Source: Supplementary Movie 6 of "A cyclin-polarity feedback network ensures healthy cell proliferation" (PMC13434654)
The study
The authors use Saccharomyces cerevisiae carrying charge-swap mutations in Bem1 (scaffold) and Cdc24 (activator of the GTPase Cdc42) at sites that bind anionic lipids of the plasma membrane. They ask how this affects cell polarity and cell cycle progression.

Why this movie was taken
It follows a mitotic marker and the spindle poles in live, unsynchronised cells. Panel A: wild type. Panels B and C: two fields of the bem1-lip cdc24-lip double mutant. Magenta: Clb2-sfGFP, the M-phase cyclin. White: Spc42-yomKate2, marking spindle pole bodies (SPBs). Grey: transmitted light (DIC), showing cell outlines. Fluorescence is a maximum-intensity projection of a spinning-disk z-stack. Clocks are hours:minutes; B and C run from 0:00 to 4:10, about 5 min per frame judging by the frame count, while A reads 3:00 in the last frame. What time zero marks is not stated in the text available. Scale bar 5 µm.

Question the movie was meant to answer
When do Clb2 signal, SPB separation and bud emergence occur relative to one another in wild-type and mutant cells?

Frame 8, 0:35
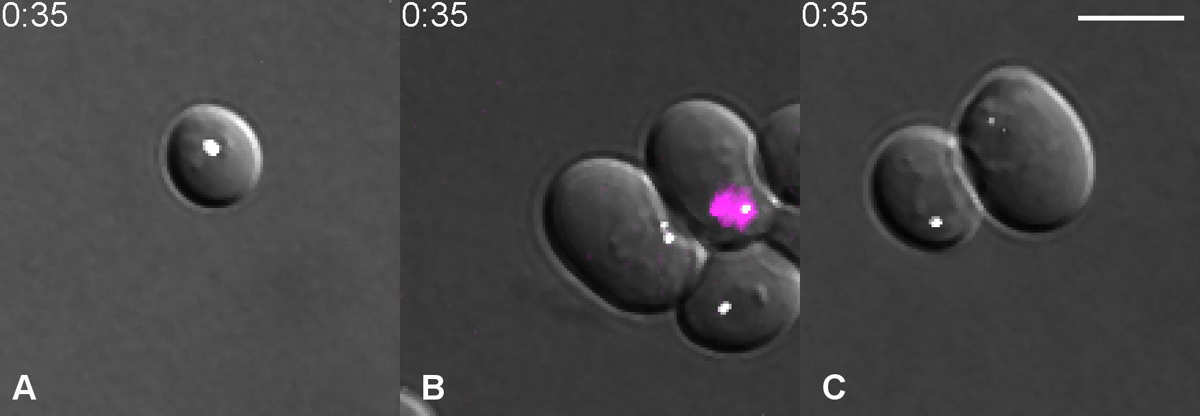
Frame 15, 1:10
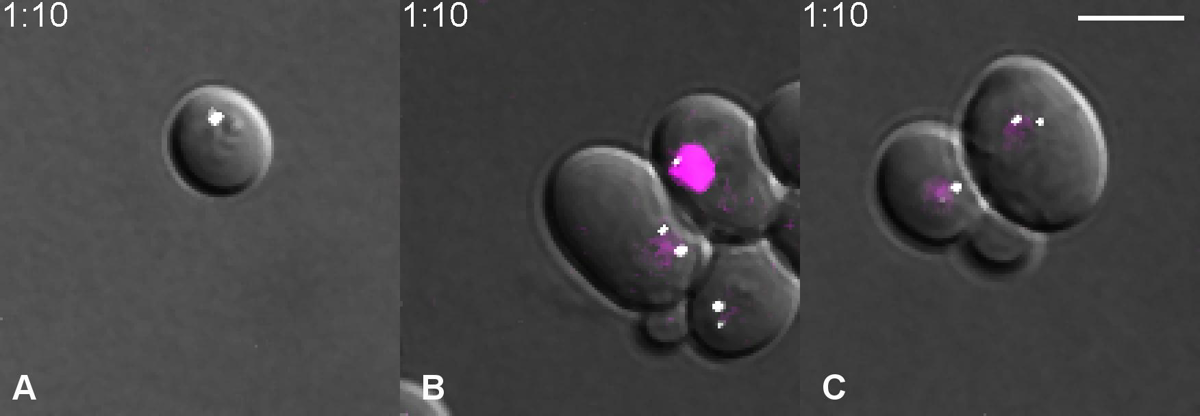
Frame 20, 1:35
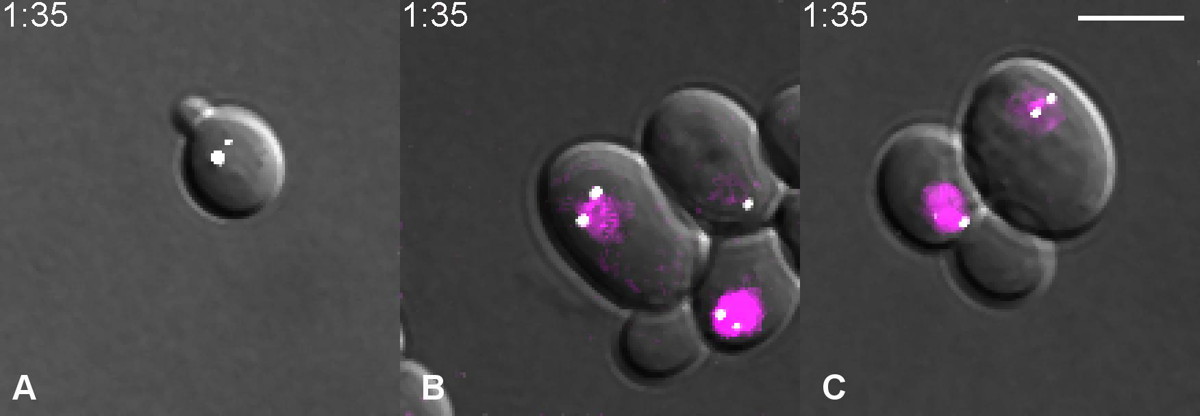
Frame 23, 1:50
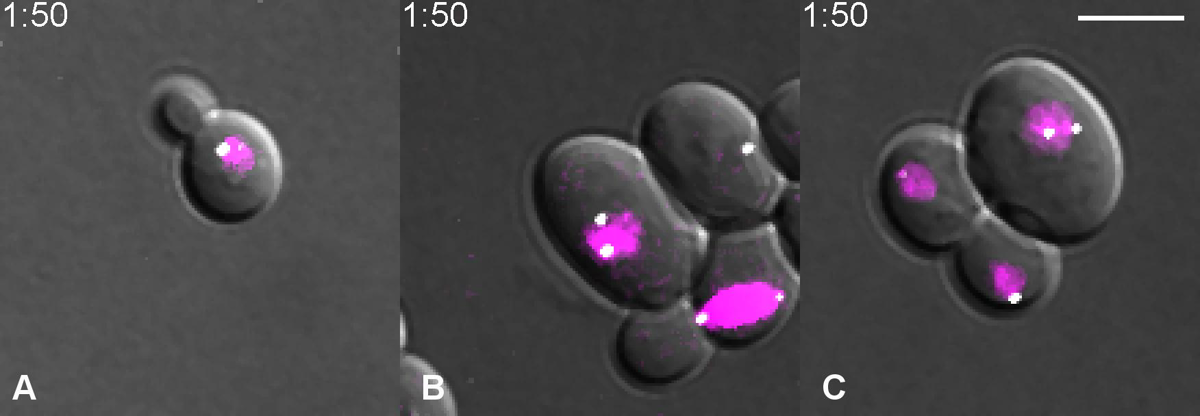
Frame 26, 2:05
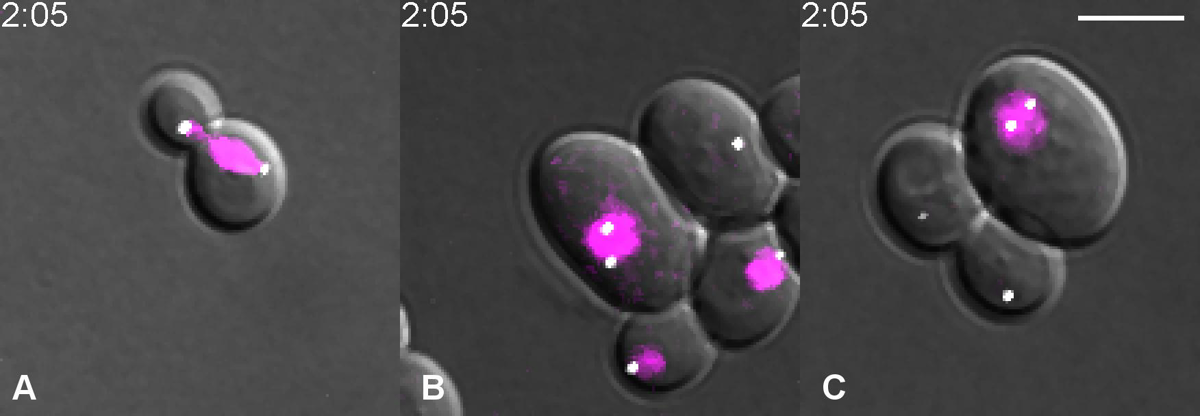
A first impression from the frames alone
Prompt mutant buds arise beside a neighbour or earlier division site; the two late buds arise at a free, opposite end. Seen: buds that appear before, or without, a long Clb2-positive unbudded phase form beside a contacting cell or recent daughter. These are panel B upper cell's first probable bud, the lower-right cell's buds at 0:55 and about 3:20, panel C left cell's buds at 0:50 and 3:05, and the probable 4:05 bud of the late-budding mother. The two buds that follow pole separation and Clb2 (panel B left cell at 2:30, upper cell at 3:25) emerge at the end away from the neighbours; the upper cell's is roughly opposite its first bud. Established: Rsr1 landmarks at old division sites recruit Cdc24. Inference: the landmark may rescue weak membrane binding of Bem1-Cdc24, and late budding may be spontaneous symmetry breaking after the landmark route fails. The cell-to-cell variability would then be partly spatial rather than purely random. Crowding, unknown ploidy and inferred old sites are serious caveats.

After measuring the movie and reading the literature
Two out-of-order buds form far from old scar
In the few mutant yeast cells whose last division site was filmed, both buds that came after the spindle poles had separated formed far from that site (2 of 2), while all four buds that came in normal order formed beside it (4 of 4); why is untested.

Haploid budding yeast normally place each bud beside the last division site. The first reader proposed that mutant buds made on time use such a site and late buds do not, perhaps because an Rsr1 landmark rescues weak membrane binding. The tests that would show this (bud scars, landmark imaging, isolated cells, rsr1 deletion) cannot be run from these movies.

The event order is confirmed. Panel B's left cell at 2:30 and upper cell at 3:25 bud after two poles and Clb2 are visible; the other buds come first, one of them judged by eye. The spatial part is only partly confirmed. The left cell's earlier division was not filmed, so its late bud cannot be scored. Contact with a neighbour is no substitute, since axial buds always lie beside the last daughter.

Counting only buds with a filmed earlier site and scored order, misordered buds are far in 2 of 2 (171 degrees here, 101 in Movie 5) and ordered buds adjacent in 4 of 4 (36-46 degrees). This gives p = 0.067, post hoc, on chosen cells with hand-placed points. Movie 2, without a pole marker, shows a possible route in one cell: Sec3 gathers 6 degrees from the old site, is lost, and the bud forms at 159 degrees.

Several measurements speak against a simple rule. Movie 3's mutant mother loses Whi5 early, buds late and still buds adjacent, at 26 degrees. The 101-degree bud is lateral, and its uncertainty overlaps ordered buds. Movie 2 has faint Sec3 at the lower side already at its first attempt. In Movie 8 a divided mother polarises away from its neck without budding. Daughters with fresh division sites stay unbudded to the end.

The best guess is that loss of a first pole at the old site causes both misordering and a far bud. Chance, landmark decay, crowding and a mother effect remain open, and Rsr1's role is untested.

Of the source, Figs. 1 and 2 and Supplementary Fig. 3 were opened. They report unstable poles, relocation and misordering; bud position against the old site is not scored in what I read. The nearest opened paper, a review, describes landmark-guided and random polarity in general. What is new is only their possible link to event order within this mutant, in six buds.

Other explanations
1. Small numbers and selection, random re-siting (about 0.35). For: n = 2 versus 4, p = 0.067, hand-placed points, chosen cells; one far bud at 101 deg. Against: no overlap of central angles in 8 buds.
2. Landmark decays with elapsed time (about 0.25). For: B upper took 150 min from anaphase to bud, versus 55-90 min for ordered main-movie buds. Against as sole cause: Movie 5 daughter (Myo1 at 1:33) and Movie 3 mother (about 1:36-1:48) are adjacent, overlapping Movie 5 mother at 1:45, which is far.
3. Crowding (about 0.2). For: far buds point into free space, and old site always coincides with contact. Against: ordered buds emerge in contact clefts. Isolated cells not available.
4. Mother or size effect. For: both misordered buds with known site are on large mothers, and in Movie 5 the daughter is ordered. Against: three ordered main-movie buds are also on mothers. Not excluded.
5. Ploidy or cell type: listed strains are MATa, and a doubled MATa cell should not bud in the a/alpha pattern (established knowledge); this movie's strain number was not matched.
6. Display artefact: unlikely, because bud position is read from DIC. Magenta saturates, so only order was used.
Rivals overlap; probabilities do not sum to one.

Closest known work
Nearest opened: PMC7328677 (review). Same: haploids bud beside the last division site through a transient landmark and Rsr1; without it a single random site forms; the Bem1-Cdc24 loop works mainly after Start. Differs: no lipid-binding mutant, and no link between event order and bud position. What is left as new is only that link, in 2 misordered and 4 ordered buds.
PMC5536948 (opened): in rsr1-deleted diploids, symmetry breaking; local Cdc24 or Bem1 can override the landmark in RSR1/rsr1 cells. Differs: optogenetic, no misordering.
PMC13434654 (source, opened): unstable poles and misordering; position against the old site not scored.
PMC3582507 (abstract only): Gps1 inhibits premature Cdc42 activation around division in haploids; a possible negative cue.
PMC3577668 (abstract only): cue-directed polarity in diploid daughters.
Seven searches of open PMC; classical cdc24 and bem1 budding-pattern papers were not reached, so absence from print is not established.

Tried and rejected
- B left 2:30 bud as 'opposite the landmark': rejected, earlier site not filmed.
- Neighbour contact as proxy for landmark: rejected, always coincides with axial position.
- Elapsed time as sole cause: rejected, adjacent and far buds overlap in time; still possible as a contributor.
- 'Late buds are far' as a general rule: narrowed to misordered buds, because the delayed Movie 3 mutant bud is adjacent (26 deg).
- p = 0.018 as headline: dropped, since two of its eight buds have no SPB marker.
- Movies 4 and 8 first buds: not used, old sites unknown after arrest. Movie 8 C moves Sec3 from upper left to upper right before budding.
- Automatic SPB counts: too noisy when neighbours enter the ROI; timings by eye.

